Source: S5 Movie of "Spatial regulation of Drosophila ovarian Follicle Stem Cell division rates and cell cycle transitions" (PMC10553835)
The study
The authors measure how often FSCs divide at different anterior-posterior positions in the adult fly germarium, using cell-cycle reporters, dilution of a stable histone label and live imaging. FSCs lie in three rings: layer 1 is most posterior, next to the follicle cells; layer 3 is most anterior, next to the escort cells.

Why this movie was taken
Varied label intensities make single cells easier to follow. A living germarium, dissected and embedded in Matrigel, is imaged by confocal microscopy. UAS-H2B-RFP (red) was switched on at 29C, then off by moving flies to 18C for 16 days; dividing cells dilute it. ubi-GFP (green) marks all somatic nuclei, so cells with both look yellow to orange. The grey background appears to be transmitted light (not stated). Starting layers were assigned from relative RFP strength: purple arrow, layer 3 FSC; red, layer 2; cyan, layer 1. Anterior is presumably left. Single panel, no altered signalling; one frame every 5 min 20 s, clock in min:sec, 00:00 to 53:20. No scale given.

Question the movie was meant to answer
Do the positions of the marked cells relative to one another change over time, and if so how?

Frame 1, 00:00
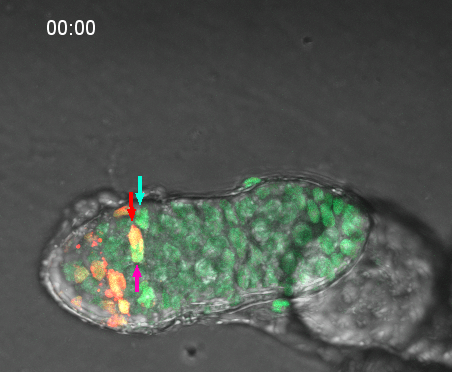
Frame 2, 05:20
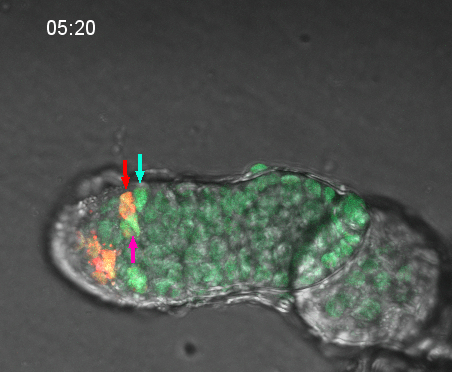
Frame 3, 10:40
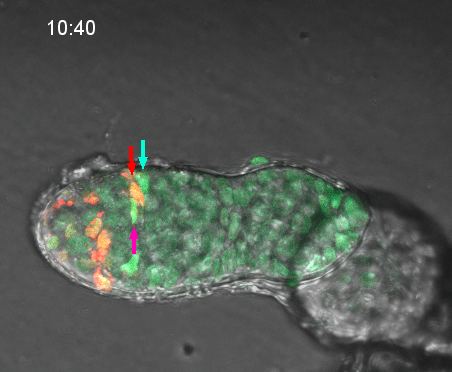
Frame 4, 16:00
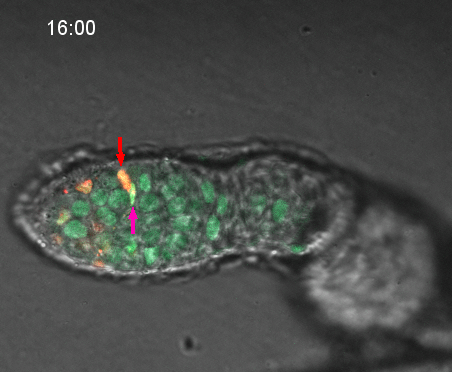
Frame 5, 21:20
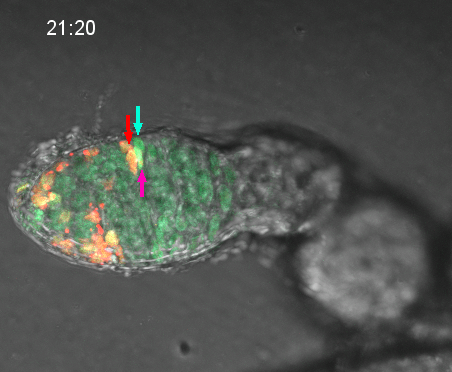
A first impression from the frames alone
The FSC pair turns about a quarter circle, from a radial stack to an axial row, against the germarium's own in-plane rotation. Seen: from 00:00 to 16:00 the line joining the two nuclei runs mostly inward from the wall, with layer 2 outer and layer 3 inner. From 21:20 to 53:20 it runs mostly along the anterior-posterior axis. Most of the turn falls in the single interval 16:00-21:20. Over the movie the germarium's long axis tips so that its posterior end goes down, and the pair turns in the opposite sense, so in-plane rotation of the tissue cannot produce it. Rolling about the long axis alone could remove the depth offset but could not create an axial one. Inference: a radial stack becoming an axial row is a small intercalation, with layer 3 moving outward behind layer 2. This is a more specific description than 'layer swap'. A depth offset combined with out-of-plane tilt remains an alternative.

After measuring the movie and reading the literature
Stem cell pair turns as tissue view changes
In one living fly ovary, one pair of neighbouring stem cells goes from lying one inside the other to lying one behind the other, but the biggest step comes exactly when the imaged slice of tissue changes most, so a real swing of one cell around the other is possible but not shown.

The tests that would settle this, 3D registration, a depth reading at the start and a membrane marker, cannot be run on these files. What follows concerns one pair in one germarium.

Follicle stem cells sit in rings against the germarium wall and are thought to trade places between rings. The authors report from this movie that a layer 3 cell moved past a layer 2 cell to layer 1. The first reader saw a sharper geometry: two nuclei start as a stack pointing inward from the wall and end as a row along the germarium.

That geometry is in the pixels. The line joining the nuclei averages 82 degrees in frames 1-4 and -4 in frames 6-11, with scatter of 14 and 24 degrees; relative to the wall the change is similar. The germarium's axis tips the other way by about 25 degrees, so in-plane rotation is not the cause. About half of the turn falls in 16:00-21:20.

Whether one cell swung around the other is unclear. That interval is also the one where successive frames match worst (0.14-0.16), though some intervals without a turn also match poorly, such as 10->11 in red at 0.20. The egg chamber fades and the outline changes abruptly, so the tissue is tilting or viewed at another depth. A depth offset of about one nucleus could then become an axial one (inference). Against a pure viewing effect, vectors from the layer 2 cell to the cyan cell and to a wall cell keep their directions over frames 3-5. An arrow switch is possible: late purple takes cyan's place and its RFP share triples; but cyan has no RFP and late purple does. I favour some real displacement, exaggerated by the changing view.

The other two histone-label movies opened also contain rows and stacks. In S3 a pair goes from row to stack and ends as a reversed row; in S4 a row becomes a stack. Neither repeats stack to row as the net change, and the full sequence is seen in 1 of 3 pairs.

The source paper reports the exchange but not the turn, and Figure 5 does not plot S5. Exchange and 'extensive radial movements' of these cells were already stated in PMC7695452. One side result: in 3 of 4 early frames the purple nucleus is level with or posterior to red, and it is RFP-poor in all four, so its layer 3 start is not evident from this movie.

Overall: the projected turn is seen; its cause is untested; interest is low.

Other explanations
(1) Out-of-plane tilt plus a pre-existing depth offset, about 25%. For: a check, egg chamber leaving focus, shortening of the wall-cell vector. By my estimate about 40 degrees of tilt with a depth offset of about 27 px (roughly one nuclear length) would suffice (inference). Against: cyan and wall-cell directions hold across 3->5.
(2) Genuine swing of the purple cell with little help from pose, about 15-20%. The 'inward' position may equally be circumferential in an oblique section, making it a move around the wall.
(3) Arrow passing to another cell at 16:00-26:40, about 5-10%. For: late purple occupies the outer-posterior spot cyan held in frames 1-3 and 5; cyan is not arrowed after frame 5; purple RFP share rises from 0.07-0.10 (frames 2-4) to 0.23-0.32 (frames 6-10), more than the red cell's 0.63-0.69 to 0.67-0.73 would explain. Against: cyan has essentially no RFP (0.00-0.01), while late purple has diffuse RFP plus red granules, so it is not simply cyan; a third cell is not excluded.
(4) In-plane rotation: rejected by sign and size.

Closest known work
Nearest: PMC10553835 (source, opened): same movie, same cell, reported as layer 3 to layer 1. Left as new: only the projected stack-to-row geometry of this one pair.
PMC7695452 (eLife 2020, opened passages): FSCs exchange AP locations and 'exhibit extensive radial movements tracked by live imaging', citing Reilein et al. 2017. Same: FSC mobility seen live. Differs: no pair turn, and 'radial' appears to mean around the circumference (my reading). Reilein 2017 was not found by search and not read.
PMC10283321 (opened passages): FSCs in rings abutting the wall, exchanging layers; no pair geometry found.
PMC8536258 (opened passages): pupal precursors move independently in anterior, posterior and circumferential directions; different stage.

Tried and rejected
First S3 segmentation failed; the second measured 72 of 97 frames, noisily. First registration script crashed; redone. In-plane rotation rejected. Simple substitution by cyan rejected on RFP. The gel speck did not give a focal depth. No scale or z data, so no micrometres or 3D angles. Measurements against the reading I favour: cyan and wall-cell vectors steady across 3->5 (against tilt); low registration also at intervals without a turn, 10->11 red 0.20 (against a tight link between section change and turn); late angles swinging by 70 degrees and a threefold rise in purple RFP share (against one clean swing of one tracked cell).

